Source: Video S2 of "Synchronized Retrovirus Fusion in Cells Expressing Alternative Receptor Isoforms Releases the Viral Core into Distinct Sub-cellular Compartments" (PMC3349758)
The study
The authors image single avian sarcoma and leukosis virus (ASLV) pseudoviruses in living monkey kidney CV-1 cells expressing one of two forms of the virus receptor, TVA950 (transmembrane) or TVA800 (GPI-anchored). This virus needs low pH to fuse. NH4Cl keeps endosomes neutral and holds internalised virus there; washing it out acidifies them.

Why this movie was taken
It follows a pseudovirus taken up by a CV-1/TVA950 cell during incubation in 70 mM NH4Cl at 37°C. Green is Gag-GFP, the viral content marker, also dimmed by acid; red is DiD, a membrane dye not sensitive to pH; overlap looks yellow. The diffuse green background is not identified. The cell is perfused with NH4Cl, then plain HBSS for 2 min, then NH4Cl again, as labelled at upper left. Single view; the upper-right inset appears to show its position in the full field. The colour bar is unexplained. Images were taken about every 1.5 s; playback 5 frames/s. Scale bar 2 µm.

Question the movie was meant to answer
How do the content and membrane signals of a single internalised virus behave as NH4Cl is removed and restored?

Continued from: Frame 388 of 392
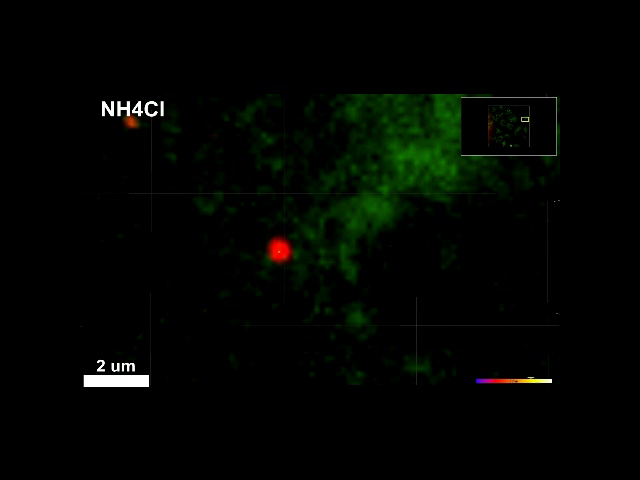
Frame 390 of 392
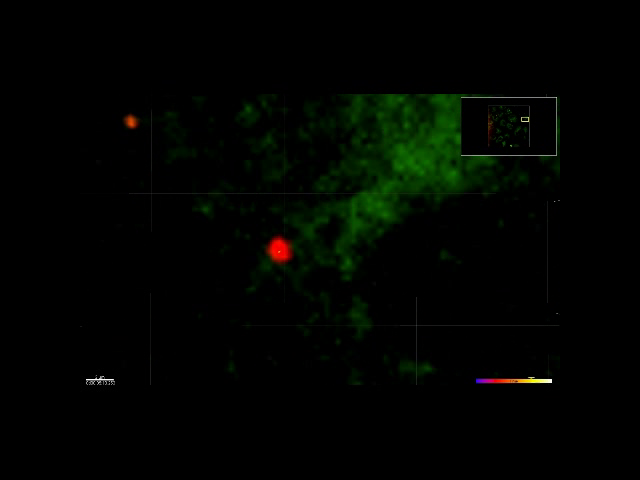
Neither virus changes in the one new image here, and the paired outcome holds: the central virus has most likely released its content, while the second keeps it. The central particle remains compact DiD without clear Gag-GFP. The second, no longer partly covered by the label, clearly carries Gag-GFP with DiD, and its signal is unchanged as the label goes, so its recovery was not a label artefact. The NH4Cl label vanishes together with the large scale bar, so its loss does not indicate another washout, and neither virus responds as if to one.

The small clock now uncovered is too coarse to read, so elapsed time rests on counting new images. The central virus has stayed dark for about 65 images since NH4Cl took effect, roughly 1.6–2.4 min. That is ample time for ordinary endosomes to neutralise, and its neighbour did so within seconds, so fusion remains the better explanation, though still an inference.

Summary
ASLV enters by endocytosis and needs endosomal acid to trigger its Env protein after receptor priming. During the first NH4Cl period (frames 1–73), two viruses kept Gag-GFP and DiD together, as expected if their endosomes were too neutral for fusion. Only about two in five movie frames carry a new image. At 1.5 s per image the whole movie lasts about 4 min, or nearly 6 min if the HBSS label spans the stated 2 min; the on-screen clock cannot be read.

As plain HBSS replaced NH4Cl, both viruses began to lose Gag-GFP within an image or two of each other (frames 75–84), slightly before the HBSS label appeared. Both then dimmed together for a while, probably by acid quenching. Departing ammonium leaves protons behind, and in this protocol that drives the first acidification almost without the proton pump (PMC3739801). From about frame 140 the central virus fell further than its neighbour relative to DiD, and it was essentially dark by frames 185–209.

NH4Cl took effect at frame 227. In that one image the neighbour regained Gag-GFP, from about 14% to over half of its starting level, and the cell's diffuse haze began to fall to about half. The central virus stayed near zero to 15% until frame 392, roughly 1.6–2.4 min. Its content was most likely released through a fusion pore, while the neighbour's was only quenched.

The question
The movie answers this clearly for the signals and partly for the mechanism. The central virus carries both markers in NH4Cl, loses Gag-GFP in HBSS while DiD persists (frames 75–209), and does not recover Gag-GFP when NH4Cl returns (frames 227–392). Lasting loss of content with membrane dye retained fits fusion and complete release, as the on-screen title "full-release" says. Two comparisons support this. The neighbour recovers fully relative to its own DiD, which itself fell to about 40% of the start. The "no-release" virus in companion Video S1 dims gradually to about 23% in HBSS and returns to about 70% within a few images of NH4Cl. Gradual dimming is therefore the ordinary course of quenching, and only the failure to recover separates the central virus. Quenching masks the moment of release, and an endosome that resisted neutralisation cannot be excluded. This is one particle, and there is no independent pH sensor.

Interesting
First, two viruses a few micrometres apart began dimming together but ended differently. Env priming, the acidity reached or the time spent acidic may differ between endosomes. I am fairly sure of the difference, but not of its cause. Such variation is expected: with TVA950, only 9 of 45 pseudoviruses entering acidic endosomes fused in another study (PMC4065388). Many particles carrying a pH-sensitive membrane reporter could be scored for endosomal pH and fusion together.

Second, the central DiD spot brightened and widened by about 20% during HBSS (from about frame 100) and then slowly returned, while DiD in the neighbour fell and in the Video S1 virus stayed nearly flat. Lipid mixing that relieves dye self-quenching could do this, placing fusion before the Gag-GFP was fully gone, but a focus change could too. Confidence is low, since the spot's centre saturates the display. Unsaturated imaging with a pH-resistant content marker would show whether DiD brightens as content leaves.

Third, the diffuse haze rose before and during HBSS and dropped sharply when NH4Cl returned. In Video S1 a similar haze rose at washout and fell with NH4Cl's return. It is probably cellular autofluorescence sensitive to pH or metabolism, a guess, but its drop marks when the solution reached this cell. Unlabelled cells put through the same perfusion would test this.

